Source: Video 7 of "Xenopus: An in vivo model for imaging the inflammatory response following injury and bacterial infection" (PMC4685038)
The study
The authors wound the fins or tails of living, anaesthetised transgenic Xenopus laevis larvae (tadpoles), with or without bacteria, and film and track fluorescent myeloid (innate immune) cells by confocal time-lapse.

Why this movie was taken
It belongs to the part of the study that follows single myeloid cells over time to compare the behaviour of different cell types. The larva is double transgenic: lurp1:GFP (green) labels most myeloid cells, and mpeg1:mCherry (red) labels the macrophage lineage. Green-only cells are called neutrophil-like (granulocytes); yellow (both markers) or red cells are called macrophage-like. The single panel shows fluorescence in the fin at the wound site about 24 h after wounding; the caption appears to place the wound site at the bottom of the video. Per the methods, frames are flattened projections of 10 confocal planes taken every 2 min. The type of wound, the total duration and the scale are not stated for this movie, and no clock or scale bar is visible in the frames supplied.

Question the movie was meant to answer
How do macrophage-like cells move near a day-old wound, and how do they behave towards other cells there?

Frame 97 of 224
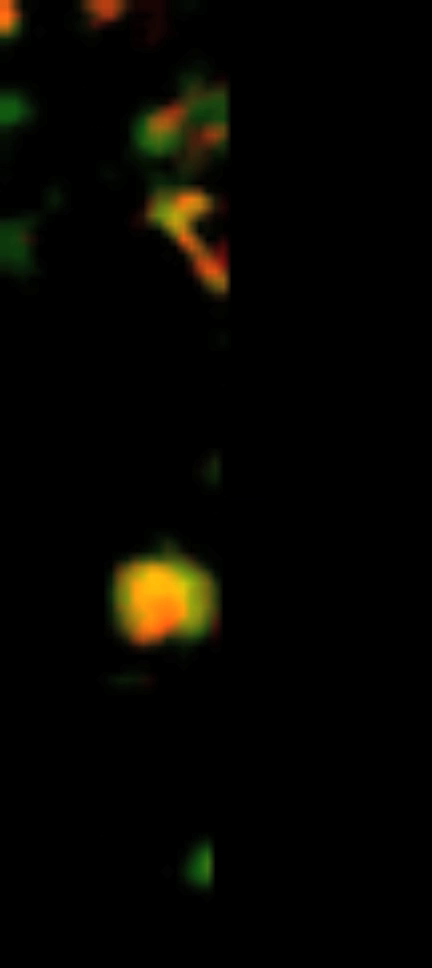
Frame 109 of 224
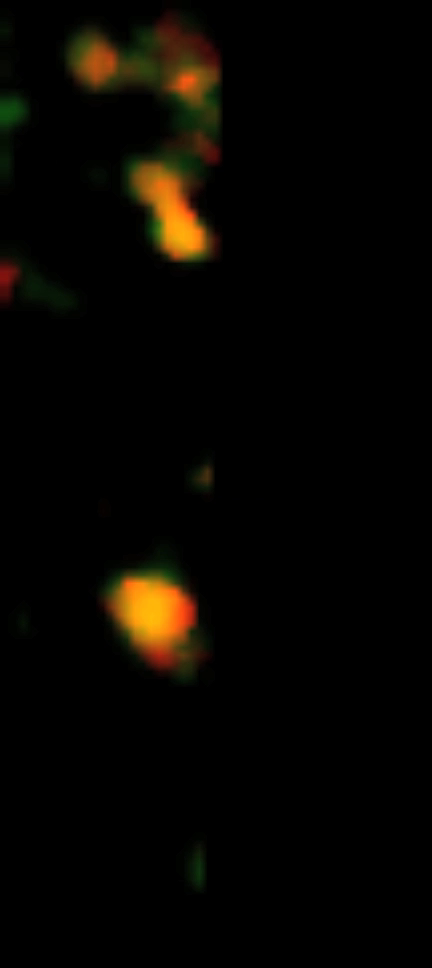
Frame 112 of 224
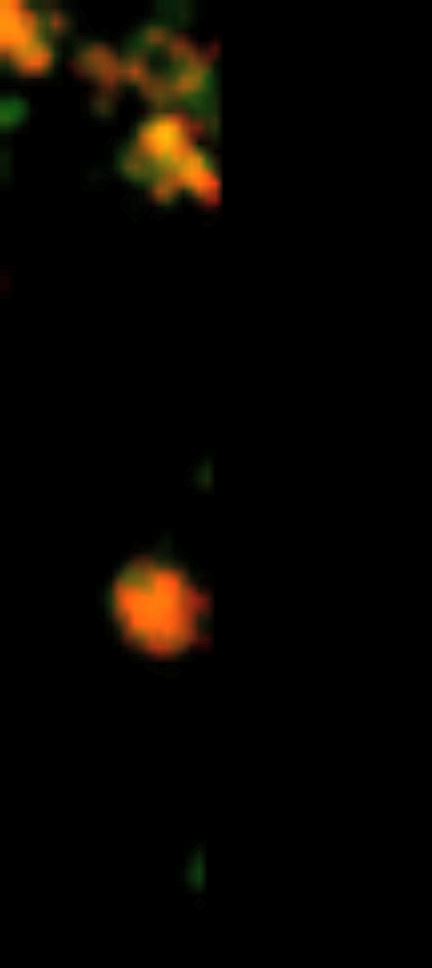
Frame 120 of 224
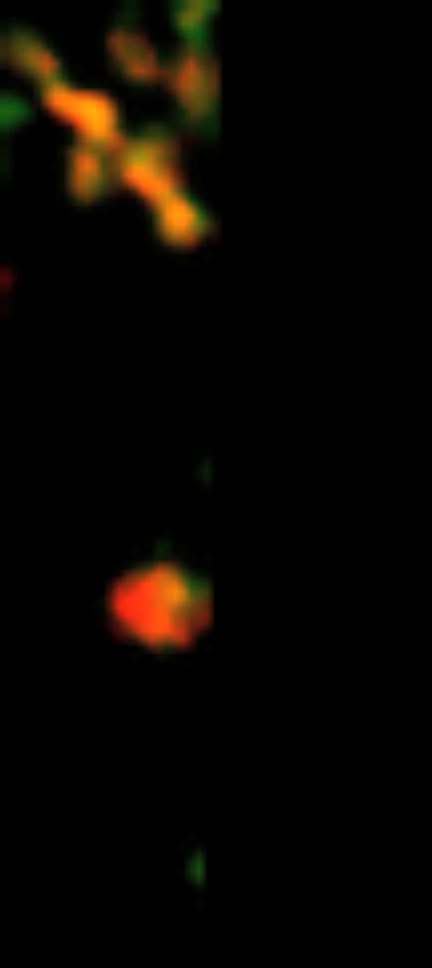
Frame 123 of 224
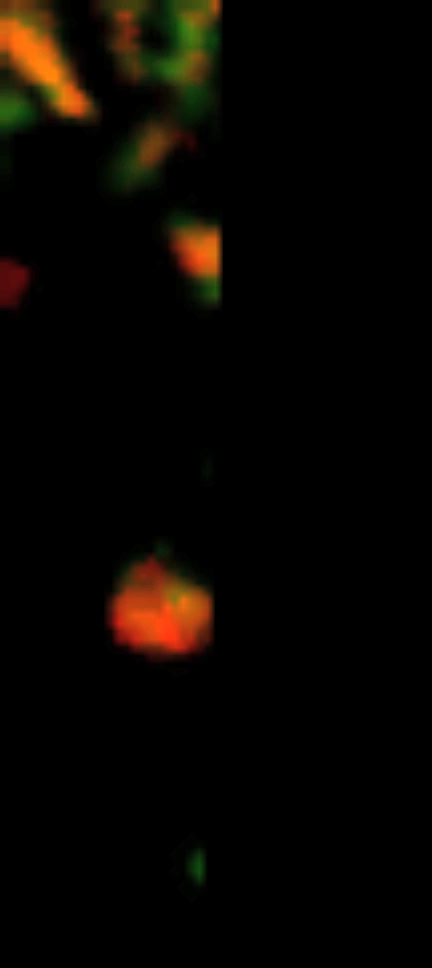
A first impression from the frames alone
A macrophage-like cell probably engulfs another mpeg1-positive cell, and GFP is lost selectively. Seen: the macrophage reaches the round double-positive cell by frame 84 and the two become one compact body. It is bright in both reporters at 89-105, then turns mCherry-weighted at 112-120, while macrophages farther from the wound stay double-positive. Established: acidic phagosomes quench GFP, whereas mCherry resists acid. Inference: the round cell was engulfed and acidified. It carried mCherry, so the target would be macrophage-like, not the expected spent neutrophil. The alternatives are that it was a neutrophil that had already taken up mCherry, or that the cells are stacked in depth. mCherry is near display saturation.

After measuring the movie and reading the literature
Swallowed cell loses its green in a macrophage
In one event in a tadpole fin a day after wounding, a red macrophage merges with a still, round, green-and-red cell, and about half an hour later most of the green is lost while the joint body stays red, as expected if the round cell was swallowed and digested.

This rests on one event (1 of 1 followed merger). There are no z-stacks, pH probe or death marker, so enclosure and acidification are untested, and whether the target truly carries mCherry came out mixed.

A red macrophage near a day-old fin wound throws a process towards a round, motionless cell and joins it at 110 min (frames 82-84). Within about 6 min they form one compact body with roughly both cells' fluorescence. The authors published exactly this as engulfment of a dying granulocyte (Video 7, Fig. 2A-C), so the engulfment is not new.

What their text leaves out is the colour change. The first drop in green-to-red ratio is just the addition of a red cell. Later, between 118 and 152 min, green falls by about 60% while red falls by about 20%, with the midpoint 31 min after contact. Red is partly saturated, so its loss is underestimated, but unsaturated pixels and edge-trimmed areas show the same ratio fall. Neighbours show no such step then, though one corner cell drifts slowly from 0.68 to 0.44 over the movie. No green cell leaves; one red-weighted cell moves off. In mmc6, one yellow and one green cell overlap in projection and separate unchanged.

The best reading is engulfment followed by loss of GFP in an acidic, digesting phagosome. The timing resembles fly macrophages, with maximal acidification at about 25 min. That cargo mCherry outlasts GFP is only suggested: the macrophage's own red supplies much of the remaining signal, and its later red does not exceed its earlier range.

Who was eaten remains open. The target is yellow, which the paper's code would call macrophage-like. It has more red than a nearby green-only cell at equal green (87 against 49), and bright green cells in mmc8 have a core red/green of only about 0.2. But in mmc6 saturated green cores average 0.52 and reach 0.91, near the target's 0.75-0.96, and most other double-positive cells in this movie are redder. Bleed-through or autofluorescence therefore remains likely enough to matter. Zebrafish also have mpeg1-positive neutrophils, and a neutrophil may have taken up mCherry.

I accept the observation, accept engulfment and GFP loss as likely in this pair, and do not accept 'another mpeg1-positive cell' as established. Macrophages eating dead macrophages is in any case known in culture and in infected zebrafish. It is a new case of a known kind, partly visible in Fig. 2A.

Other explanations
1. Cells stacked in depth, no engulfment (about 0.1). For: projection of 120-240 µm depth; adding a red cell alone explains the first G/R drop. Against: a second drop about 30 min later with no new cell, no bright green cell left or leaving, compact for about 90 min. Decisive z-stack test not possible.
2. Bleaching, focus or gain (under 0.05). For: the corner cell's G/R drifts down slowly. Against: target steady for 106 min, no step in neighbours at 140-152 min.
3. Crop edge or red saturation (under 0.05 for the whole effect). Red saturation does exaggerate selectivity; the drop survives trimming and unsaturated-only pixels.
4. Lysis and leakage (about 0.05). Cytosolic mCherry should leak too, but if the target's red is mostly bleed-through this argument weakens; loss begins only after merger.
5. Target red is bleed-through or autofluorescence (about 0.35, raised after testing). For: R and G co-vary (r = 0.77), red core lies where green is brightest, bright green cores in mmc6 reach 0.91. Against: red excess over a green-only cell at equal green, mmc8 cores about 0.2, and red fell less than predicted (about 290 against 585, saturation-limited).
6. Neutrophil target, as the authors say, with own or ingested mCherry (about 0.43 together). Not excluded; target is small, round and less red than most double-positive cells.

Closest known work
Nearest: PMC4685038 (opened; source) reports this same engulfment. Left as new: only the timing of green loss and the note that the target is yellow.
PMC7612538 (opened): live efferocytosis in fly embryos; same sequence and timescale (maximal acidification about 25 min), notes GFP quenching; purpose-built pH probes.
PMC7604347 (opened): larval zebrafish mpx+ mpeg1+ cells judged to be neutrophils with endogenous reporter; same kind of double-positive cell, not seen being eaten.
PMC6571464 (opened): time-lapse of mouse macrophages eating apoptotic macrophages ex vivo.
PMC4509513 and PMC4819607 (opened): macrophages engulf dead infected macrophages in zebrafish granulomas; infected, not a wound.
PMC6961211 (abstract only): mCherry-GFP tandem reporter turns red-only when GFP is quenched in lysosomes.

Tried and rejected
A second engulfment by the same macrophage (frames 174-224): it touches yellow cells, and one at frames 194-210 is not identifiable by 213, but other yellow material lies just above; not claimed.
Lasting gain of mCherry by the macrophage: not shown, its later red overlaps its earlier range.
The immediate G/R drop at contact as quenching: rejected, adding a red cell produces it.
Edge clipping and saturation as the whole cause: rejected.
Bleed-through test in other movies: mixed, so the claim that the target is mpeg1+ was lowered.
Earlier wording that neighbours keep their colour: narrowed to 100-166 min, because slow drift exists over the full movie.

